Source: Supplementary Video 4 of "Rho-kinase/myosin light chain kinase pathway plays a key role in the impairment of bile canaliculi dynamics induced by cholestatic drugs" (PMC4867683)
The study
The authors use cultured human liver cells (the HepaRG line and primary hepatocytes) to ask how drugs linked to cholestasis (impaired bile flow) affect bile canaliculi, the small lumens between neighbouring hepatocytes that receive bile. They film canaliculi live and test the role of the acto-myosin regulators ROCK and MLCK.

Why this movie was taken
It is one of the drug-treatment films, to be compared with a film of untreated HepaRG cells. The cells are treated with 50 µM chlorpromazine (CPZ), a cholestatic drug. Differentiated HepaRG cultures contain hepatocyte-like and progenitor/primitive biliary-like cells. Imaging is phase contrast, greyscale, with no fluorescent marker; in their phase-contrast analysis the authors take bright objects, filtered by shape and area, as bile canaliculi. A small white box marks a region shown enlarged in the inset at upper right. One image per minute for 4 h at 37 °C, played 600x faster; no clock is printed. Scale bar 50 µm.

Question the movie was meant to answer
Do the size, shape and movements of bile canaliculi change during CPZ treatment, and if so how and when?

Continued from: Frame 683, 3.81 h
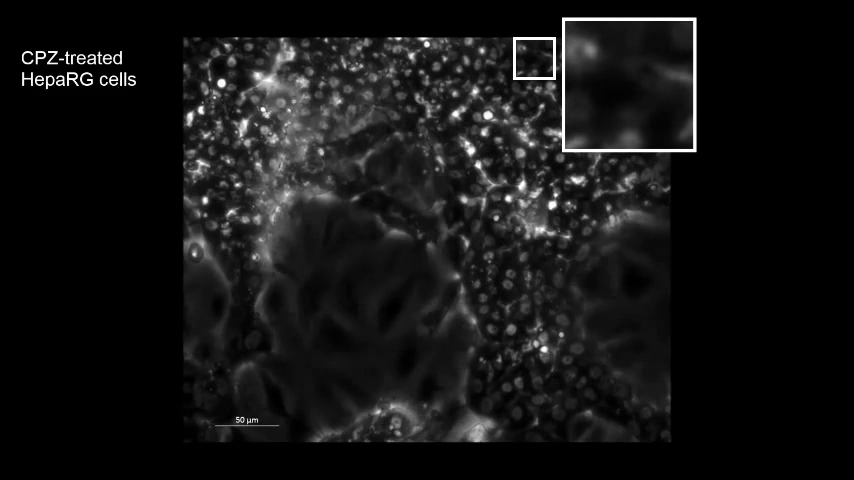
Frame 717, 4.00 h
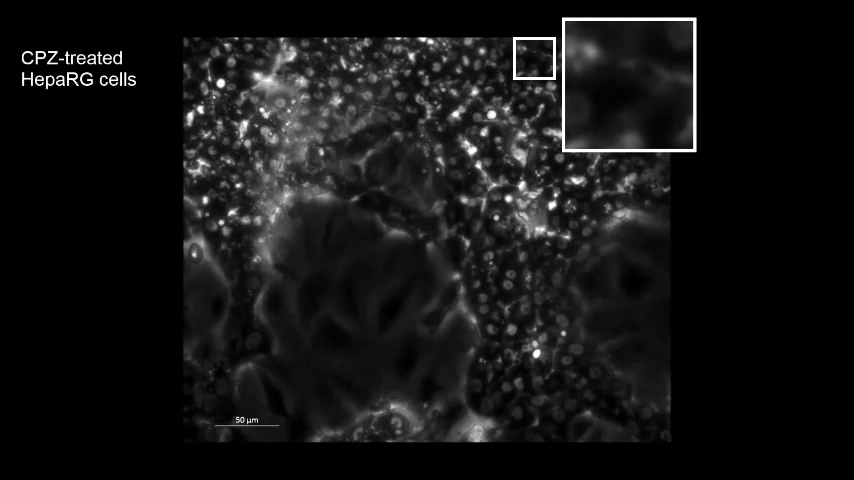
The enlarged canaliculus ends the recording still narrowed. Its slit dims further and does not refill where it can be seen, although a small faint patch appears along the same hepatocyte border, toward the brighter body on the far side. A trace of fluid may have shifted along a nearly closed channel, but nearby nuclei also come into view, so a focus change could produce both effects.

Deeper in the colony, the fork of the long branched lumen stays open, and the collapsed pocket remains a cluster of specks beside its bright neighbour, so that loss has lasted. Higher up, a rounded body broadens from about 3.9 h into a large, bent mass by 4.00 h, while the lower spherical cluster keeps reshaping. Such rapid bulging fits blebbing, stressed cells better than pulsing lumens.

Over four hours with chlorpromazine, then, constriction spread mainly in the first 1.2 h, stayed uneven and, in the enlarged lumen, was not reversed. About 60% of the compact lumens end at least 30% dimmer, against about 20% after the same time in the untreated film of this field. Raised actomyosin tone is plausible, but attributing it to ROCK or MLCK needs inhibitors.

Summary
Hepatocytes seal off canaliculi between their apical membranes. Secretion fills these lumens, while actomyosin in the surrounding cells sets their tone and helps move bile. At 0.00 h the colonies hold many open lumens, and the enlarged one is an angular pocket about 10 µm across (about 90 µm²). It keeps its size for the first minutes, then shrinks to 63 µm² by 0.36 h and 49 µm² by 0.56 h. It squeezes to 34 µm² at 0.91 h, refills to 47 µm² by 1.20 h, and contracts to 27 µm², about 6 µm across, by 1.52 h. It flattens into a bent strip by 2.30 h and a slit by 3.31 h, and does not refill by 4.00 h. Rising wall tension with fluid loss is the likeliest cause, though lower secretion could contribute.

Other lumens respond unevenly. About half of the compact ones are at least 30% dimmer by 1.20 h. The star-shaped lumen thins, and the long branched one breaks up by 2.80 h but keeps its fork. Two compact lumens narrow, regain their size, then collapse into specks at 2.27-2.42 h and 3.64-3.73 h. Blebbing-like clusters from 2.32 h suggest stress in some cells.

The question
Yes for size and shape, only partly for movement. The untreated film shows this same field and ends with the enlarged lumen in nearly the shape it has here at 0.00 h. At 0.56 h about a quarter of tracked compact lumens are dimmed by 30% or more (2% untreated), at 1.20 h about half (4% untreated), and at 4.00 h about 60% (20% untreated). Narrowing is therefore early, spreads mostly within 1.2 h, and is absent at this scale without drug. Nuclear sharpness hardly changes from five minutes to about 1.2 h, so focus explains little of it.

The enlarged lumen alone is a weaker witness: untreated, it was a thin strip of about 50 µm² for more than 1.5 h before opening to nearly 100 µm², so a slit is not unique to the drug. Its late slit also runs to the border of the enlarged view. Walls keep moving, with partial squeezes and refilling, so a loss of rhythm is not clear from this film. One film per condition does not test ROCK or MLCK. In the fasudil film, a different field, lumens look wider with time, which fits ROCK-dependent tone.

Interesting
1. Narrowing is reversible in some lumens. One compact lumen falls to less than half its area by 0.36 h and regains it by about 2.8 h; another falls by about a third and refills by about 2.0 h. Secretion may continue behind pinched channels. Confidence is high for the size changes, low for trapping. A fluorescent bile-acid analogue and photobleaching recovery would test whether such lumens still exchange contents.

2. Both refilled lumens then collapse into specks within minutes while neighbours stay bright. They could be ruptured lumens or dying cells. In HepaRG cells given another cholestatic drug, large changes in canalicular size went with tight-junction loss and apoptosis (PMC8272035). Confidence is high that they collapsed, low about why. Labelling apical membrane and tight junctions, with a viability dye, would separate these.

3. The broad flat areas, probably primitive biliary-like cells, gain dark, ridge-like bands during chlorpromazine. Their relative texture rises by about a fifth over the film but does not rise in the untreated one. Chlorpromazine may raise tension or cause retraction in these cells too. Confidence is moderate for the change, low for the cause. Live actin imaging or traction-force microscopy, with ROCK-inhibited controls, would test it.

